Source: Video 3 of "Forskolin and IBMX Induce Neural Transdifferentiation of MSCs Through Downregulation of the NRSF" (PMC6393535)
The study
The authors treat mesenchymal stem cells (MSCs) from rat bone marrow with forskolin and IBMX (together "FI"), two small molecules that raise cAMP, and test whether the transcriptional repressor NRSF has a part in the cells' neural-like changes.

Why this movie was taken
According to the text, it is the empty-vector control for an NRSF overexpression experiment. The MSCs were transfected with empty pCMV-myc plasmid and kept in FI for 4 days. They were loaded with the calcium dye Fluo-4 and filmed live on a confocal microscope at 37 °C. Colour is a spectral intensity scale: cool colours (blue) are low Fluo-4 signal, warm colours (yellow, red) are high. By the methods, dopamine (final 100 µM) is added in buffer after 15-20 images; the exact frame is not marked. Single panel. Images are stated to be 1.137 s apart, so 298 frames would be about 5.6 min if each image is one frame. No clock or scale bar.

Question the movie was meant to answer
Does Fluo-4 signal in these control cells change after dopamine is added, and if so in which cells, when and how strongly?

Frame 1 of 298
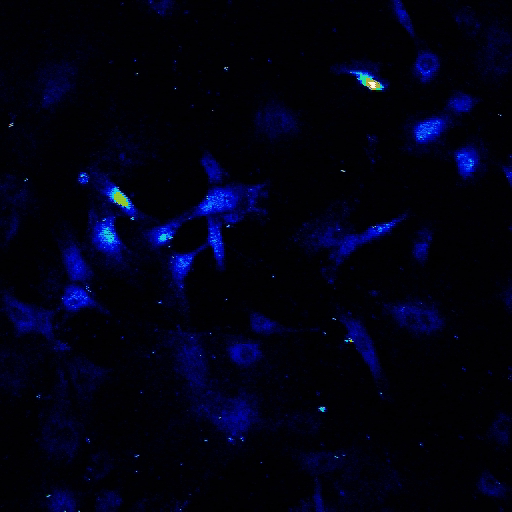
These are rat bone-marrow MSCs carrying an empty plasmid, so the plasmid itself should not alter their NRSF, though four days of FI might. Forskolin drives adenylyl cyclase and IBMX blocks cAMP breakdown, so cAMP stays high; in other MSC work this makes the cell body retract and leaves thin processes. A resting cell holds cytosolic calcium near 100 nM by pumping it out across the plasma membrane and into the ER. Dopamine will test whether these cells have receptors coupled to calcium entry or store release, which Fluo-4 would report as a brightening.

Dopamine should not be present yet, and most cells look to be at rest, with low Fluo-4 signal. Their shapes are mixed: some have compact bodies with tapering or long thin processes, including a cluster whose processes reach neighbouring cells, while others remain broad, flat and faint. A few rounded cells show a dimmer centre, probably the nucleus. Two spindle-shaped cells are far brighter than the rest, and the one far from the cluster already reaches the top of the scale, which would hide part of any further rise. They may be in a spontaneous calcium transient, have chronically raised calcium, or simply be thicker or more heavily dye-loaded; Fluo-4 is not ratiometric, so one frame cannot decide. Each cell's change from its own baseline will be the useful measure.

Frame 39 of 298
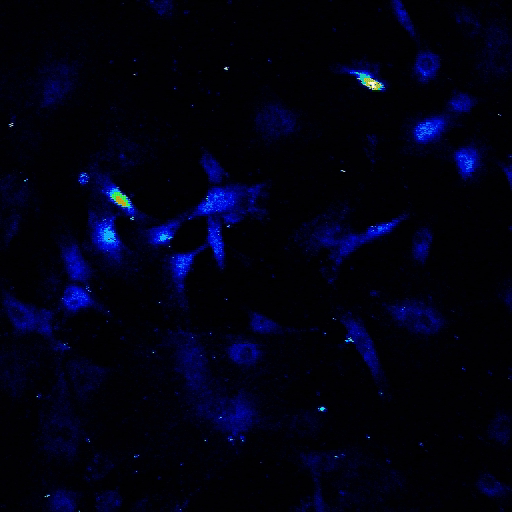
The MSCs hold their calcium steady over these 43 s, with pumping and leak apparently in balance. No cell rises clearly from its own baseline: the clustered cells, rounded cells and faint flat cells keep their Fluo-4 levels or sag by a few per cent, as slow bleaching would produce. The bright spindle cell beside the cluster flickers from image to image without a net change.

Both very bright cells stay bright throughout, which makes a brief spontaneous transient unlikely, since those usually decay within tens of seconds. Sustained high calcium, cell thickness or heavy dye loading fit better.

If each frame is one image and dopamine went in after image 15-20, the cells have had roughly 20-25 s of it. Store release through Gq and IP3 typically begins within seconds of receptor binding, so there is no sign of a fast, shared response yet. Slow mixing, later addition, or receptors coupled mainly to cAMP could each explain the silence.

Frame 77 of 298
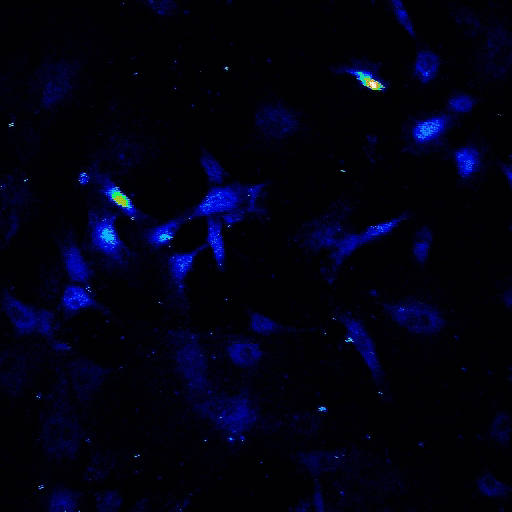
Most MSCs keep their resting calcium balance for another 43 s, but one compact cell near the far, very bright spindle cell shows a small slow rise. Its Fluo-4 climbs about 15% between roughly frames 50 and 68 and starts to ease off by frame 77, while the cells around it do not follow. A single slow swing like this looks more like spontaneous activity than a shared dopamine response; bone-marrow MSCs are known to show spontaneous calcium oscillations sustained by ATP that they release themselves [PMC5597679]. The clustered cells, the rounded cells and the broad flat ones hold their levels, and both very bright cells stay high.

If dopamine went in after image 15-20, the cells have now had about 65-70 s of it, and slow mixing becomes a weaker explanation for the general silence. A prompt Gq-IP3 release should have shown by now. Human bone MSCs express D1 and D2 receptor transcripts [PMC6942280], but such receptors may signal mainly through cAMP: D1-type receptors would add little if cAMP is still near its ceiling after FI, and D2-type receptors would lower it, neither necessarily moving calcium. A later addition, or a slow calcium entry still to come, remains possible.

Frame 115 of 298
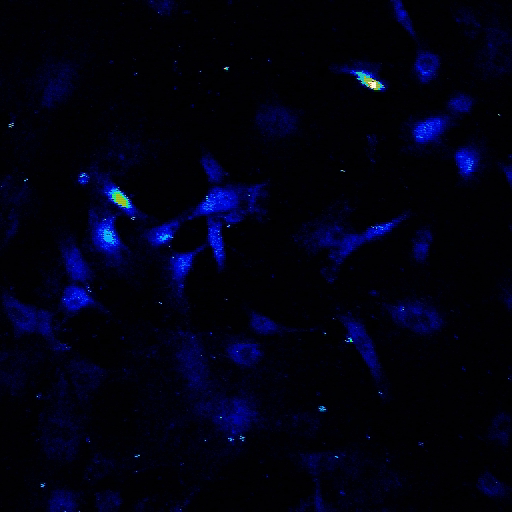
Most MSCs still keep calcium influx and clearance in balance, and no cell rises above its baseline during this third 43 s stretch. The compact cell that swung upward earlier now falls by about 20%, dipping just below its starting level by about frame 112, which completes one slow spontaneous-looking swing. The other cells hold their Fluo-4 levels within flicker and both very bright spindle cells stay high. Most cells are about 5-10% fainter than at the start, compact as well as flat, which is more likely gradual bleaching than a fall in calcium.

If dopamine went in after image 15-20, the cells have now had about 110 s of it. That also weighs against a modestly delayed response, such as store-operated entry, which would normally follow store release that has not been seen. Neighbours joined by processes show no spreading calcium wave either. Silence cannot separate absent receptors from receptors signalling without calcium. A later addition than the methods state would also fit.

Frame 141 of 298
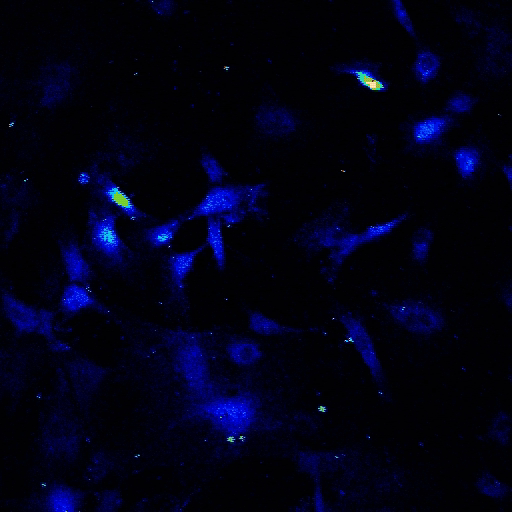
The broad, flat MSCs are the first to gain cytosolic calcium in a sustained way. Two adjoining flat cells below the cluster begin to brighten around frame 124, after the faint thin sheet of cytoplasm around them starts to brighten slightly from about frame 115, and by frame 141 their Fluo-4 is near double its baseline. Another cell near the lower edge follows from about frame 129 and also doubles, and two more flat cells along that side are just starting at frames 137-141. Each main rise takes roughly 12-18 s and has not reversed by frame 141, so slow entry or gradual store release fits better than a sharp IP3-driven spike.

The compact, process-bearing cells still hold close to their levels, as do the two very bright spindle cells and flat cells farther away, so this is a local start and not a shared response. Onset is about 120 s after the stated dopamine addition, so a slow response, later dopamine arrival or spontaneous activity are all possible. Bright specks on and beside the flat pair brighten too while distant specks do not and the image does not shift, so they may be dye-loaded compartments of the same cells; focus drift alone would not explain the pattern.

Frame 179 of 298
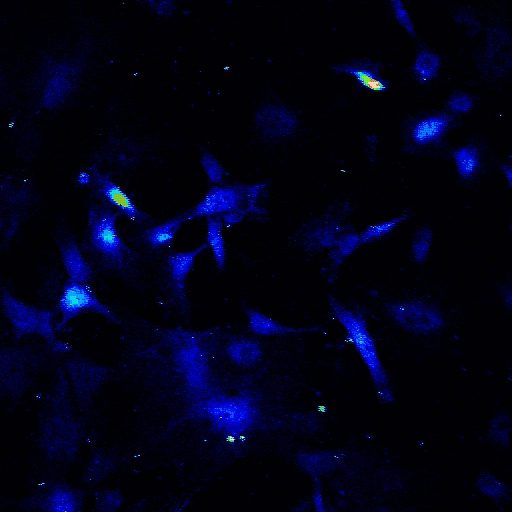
Calcium rises are now reaching more MSCs, mostly later the farther they lie from the first flat pair. The flat cells along that lower side finish rising by about frame 160. A compact, process-bearing cell at the edge of the cluster starts around frame 144, doubles its Fluo-4 by frame 160 and stays there. A small cell with one long process, lying between the flat pair and a long spindle cell, climbs gradually from about frame 140 and is roughly two-thirds brighter by frame 179. The spindle cell follows from about frame 168-171 and more than doubles by frame 179, most strongly mid-body. One flat cell at the far side of the field also begins around frame 170, well ahead of closer cells.

The order suggests a slowly advancing trigger more than random timing, for example late or poorly mixed dopamine, or a diffusible signal such as ATP released by cells. It is not a simple contact wave: the rounded cell lying beside the flat pair has barely moved, and the cells inside the cluster hold steady.

The two members of the flat pair now separate. The lower one keeps a plateau, while the upper one dips around frame 148 and peaks again around frame 176, so it is cycling between gain and clearance. The sustained rises elsewhere suggest continuing calcium entry, perhaps after store release. These onsets come some 140-175 s after the stated addition, and spontaneous activity is not excluded.

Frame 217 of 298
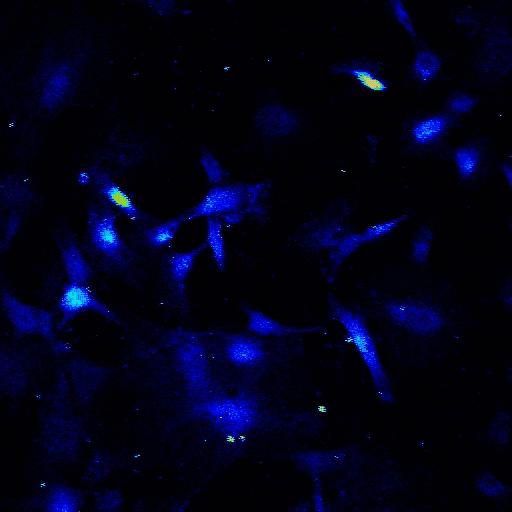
Another MSC joins the slow recruitment. The rounded cell beside the raised flat pair starts gaining calcium in earnest around frame 191-198, about doubles by frame 210 and stays up to frame 217. Its dim centre becomes about 40% brighter than its rim, so the rise probably reaches the nucleus: calcium passes through nuclear pores, and Fluo-4 there reports it too. This cell responds some 75 s after the flat pair it lies beside, so a cell's own threshold or receptor supply matters as well as its position. The small process-bearing cell next to it was already raised and edges higher.

Most earlier responders have not recovered. The compact cell stays high, and the long spindle cell holds its rise with small fluctuations. Plateaus this long suggest calcium entry continuing to balance extrusion, though the source cannot be seen. The upper cell of the flat pair behaves differently, falling to a trough near frame 206 and turning up again, roughly 60-65 s after its previous trough, so it seems to be oscillating.

A broad flat cell beyond the spindle cell begins around frame 200 and is about 40% brighter by frame 217, and the far flat cell settles on a raised plateau. With new onsets roughly 200 s after the stated addition, a slow, uneven dopamine response is plausible, but spontaneous activity is not excluded.

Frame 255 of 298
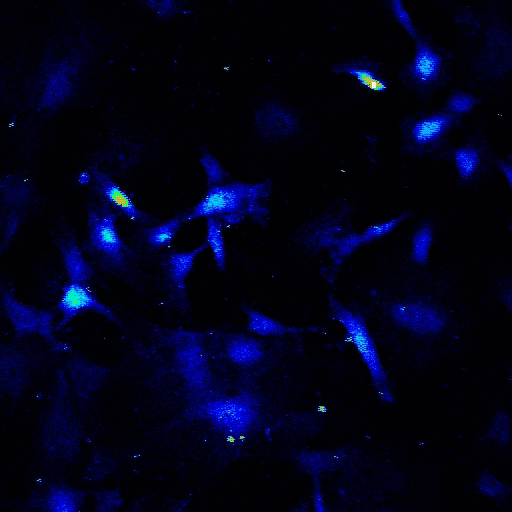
Calcium rises now reach MSCs on the side of the field farthest from the first flat pair. The broad cell at the hub of the cluster climbs gradually from about frame 225 and is clearly raised by frame 255, about half above its baseline. The cells joined to its processes change little, so calcium is not visibly spreading fast through those contacts, although the small cell lying against the hub begins to edge up. A rounded cell far away rises faster: its dim nucleus stands out until about frame 240, then becomes much brighter than its rim by frame 250, again suggesting that the rise reaches the nucleus. A small oval cell also brightens from about frame 240, and the compact cell near the far, very bright cell climbs steadily.

Several raised cells partly dim, so clearance is temporarily beginning to outpace calcium supply. The rounded cell beside the flat pair sags from about frame 212, the broad flat cell beyond the spindle cell peaks near frame 231, and the upper flat cell peaks near frame 229; the last two then dip to frames 251-252. The compact cell creeps higher and the long spindle cell keeps its plateau, while the bright spindle cell beside the cluster shows no clear change.

These onsets come roughly 235-255 s after the stated addition. Their late timing and position continue the slow progression across the field, which favours late arrival or slow spread of a trigger, whether dopamine or a signal the cells release, but accumulating stress could look similar.

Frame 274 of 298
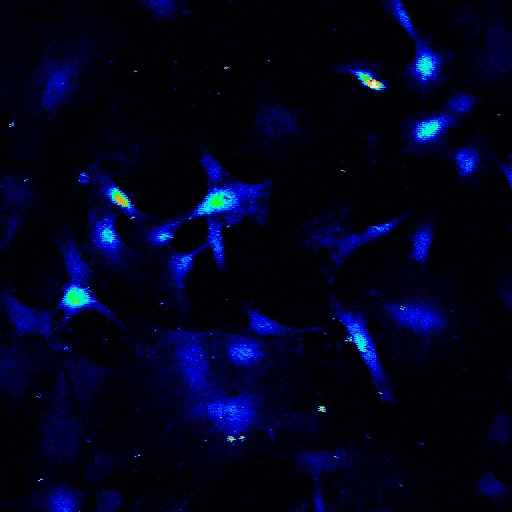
Most MSCs now gain calcium together, in the most widely shared change so far. Between about frames 250 and 275 some two-thirds of the cells brighten, against fewer than a third in earlier stretches of the same length, and none of them falls. Cells that had been sagging turn up again: the rounded cell beside the flat pair, the broad flat cell beyond the spindle cell and the upper flat cell. Cells on long plateaus, such as the compact cell, the long spindle cell and the far flat cell, step higher.

The hub cell climbs to about twice its baseline, strongest in the cell body, after some 55 s of rising; that is too slow for a single IP3-driven spike, so sustained entry, or store release with weak clearance, fits better. The small cell lying against it also rises, by about a quarter, and a process-linked neighbour rises slightly, so some spread through contacts is possible, but cells elsewhere rise at the same time. The rounded cell and the compact cell near the far, very bright cell rise as well.

A branched cell, some cluster cells, cell-free areas and distant specks hardly change, so a lamp or focus shift is unlikely. A shared rise across separate cells points to something in the medium, such as accumulating dopamine action, released ATP or a common stress. About 290 s after the stated addition, without a vehicle control these cannot be separated.

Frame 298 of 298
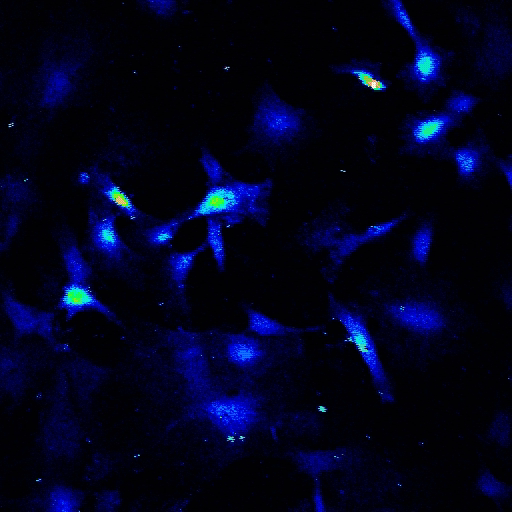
Recruitment continues to the end of the movie. A broad, flat MSC beyond the hub of the cluster, close to its resting level until now, begins gaining calcium around frame 278-280, is clearly raised by frame 290 and is still creeping up at frame 298, at nearly three times its baseline. The compact cells near the far, very bright cell hold or edge higher. The bright spindle cell beside the cluster also rises, by about 10%, its first clear change. The hub's climb levels into a plateau by about frame 286, suggesting that extrusion has caught up with supply.

Recovery is cell by cell. In the flat pair, the upper cell has been fading since its peak near frame 271, the latest of four peaks 45-60 s apart, while its neighbour stays raised. The far flat cell and the broad flat cell beyond the spindle cell also ease off slightly.

This latest onset comes roughly 300 s after the stated addition. Overall, these control cells show no prompt, shared response, then staggered rises that progress across the field, followed by a more widely shared late step. By the end about two-thirds of the cells, both flat and process-bearing, are at least a fifth above baseline. That pattern fits slow calcium entry with differing thresholds better than synchronous Gq-IP3 release. Dopamine may be the trigger, but with its arrival unmarked and no vehicle control, a signal released by the cells, or spontaneous or stress-related rises, remain possible.

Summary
A resting MSC keeps cytosolic calcium low by balancing leak against pumping out of the cell and into the ER. Fluo-4 brightens when entry or store release exceeds that clearance. At 1.137 s per image, cells held their baselines for about the first 2.3 min, apart from slow bleaching and one small, slow swing in a single compact cell. Two spindle cells were bright from the start. Two adjoining flat cells then roughly doubled their signal from about 140 s (frame 124), followed by flat cells near them, a compact process-bearing cell from about 163 s and a long spindle cell from about 193 s. A rounded cell followed at about 216 s, the cluster's hub cell from about 255 s, a distant rounded cell from about 272 s and a last flat cell from about 316 s. A wider step, shared by about two-thirds of the cells, came at about 283-312 s (frames 250-275). Most rises lasted to the end at about 338 s; one flat cell cycled every 45-60 s. Slow entry exceeding clearance, perhaps after gradual store release, is the likeliest mechanism, but the calcium source cannot be seen.

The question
Partly. Fluo-4 rises in about two-thirds of the cells, both flat and process-bearing, but without a prompt, shared response. Frames 1-115 show near-steady baselines. Frames 124-179 show the first rises, frames 191-250 further recruitment, and frames 250-298 a shared step and the last recruit. If dopamine arrived at about 16-22 s, these onsets lag it by roughly 120-300 s. The largest relative rises, in the long spindle, distant rounded, compact and last flat cells, reach about three times baseline or more on the displayed scale; the hub about doubles and others are modest. That scale is not calibrated to calcium. In companion Videos 2 and 4 most responding areas rise within about 30 frames of each other, so a shared response can be seen in this kind of recording; Video 1 is staggered like this one. Dopamine's arrival is unmarked and there is no vehicle control, so the movie cannot show that dopamine caused the rises.

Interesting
First, onset is later the farther a cell lies from the first flat pair (rank correlation about 0.7 in 21 cells), and many separate cells then step up together (frames 250-275). A slowly spreading trigger in the medium would fit: unevenly mixed dopamine, or ATP, which bone-marrow MSCs release and respond to with calcium rises [PMC5597679]. I am confident of the overall order but not of its cause; a rounded cell beside the pair responded late and one far flat cell early. Fast perfusion with a tracer dye, apyrase or P2Y blockers, and a vehicle addition would test it.

Second, the nucleus goes from dimmer to 40-70% brighter than the rim as rounded cells respond (frames 191-217 and 240-255). Calcium may be reaching the nucleus, where it could influence transcription. I am moderately confident: the switch is clear, but dye held in organelles of the rim, or dye behaving differently in the nucleus, could exaggerate it. A nuclear-targeted calcium sensor with z-stacks would test it.

Third, neighbours handle calcium differently. One cell of the flat pair oscillates while the other holds a plateau, and most responders stay raised (frames 136-298). Oscillation suggests working store release and clearance; the plateaus could mean continuing entry or failing clearance, as in stress. I am sure of the difference but unsure of the mechanism. Calcium-free buffer, thapsigargin, dopamine antagonists and a viability dye would separate these.

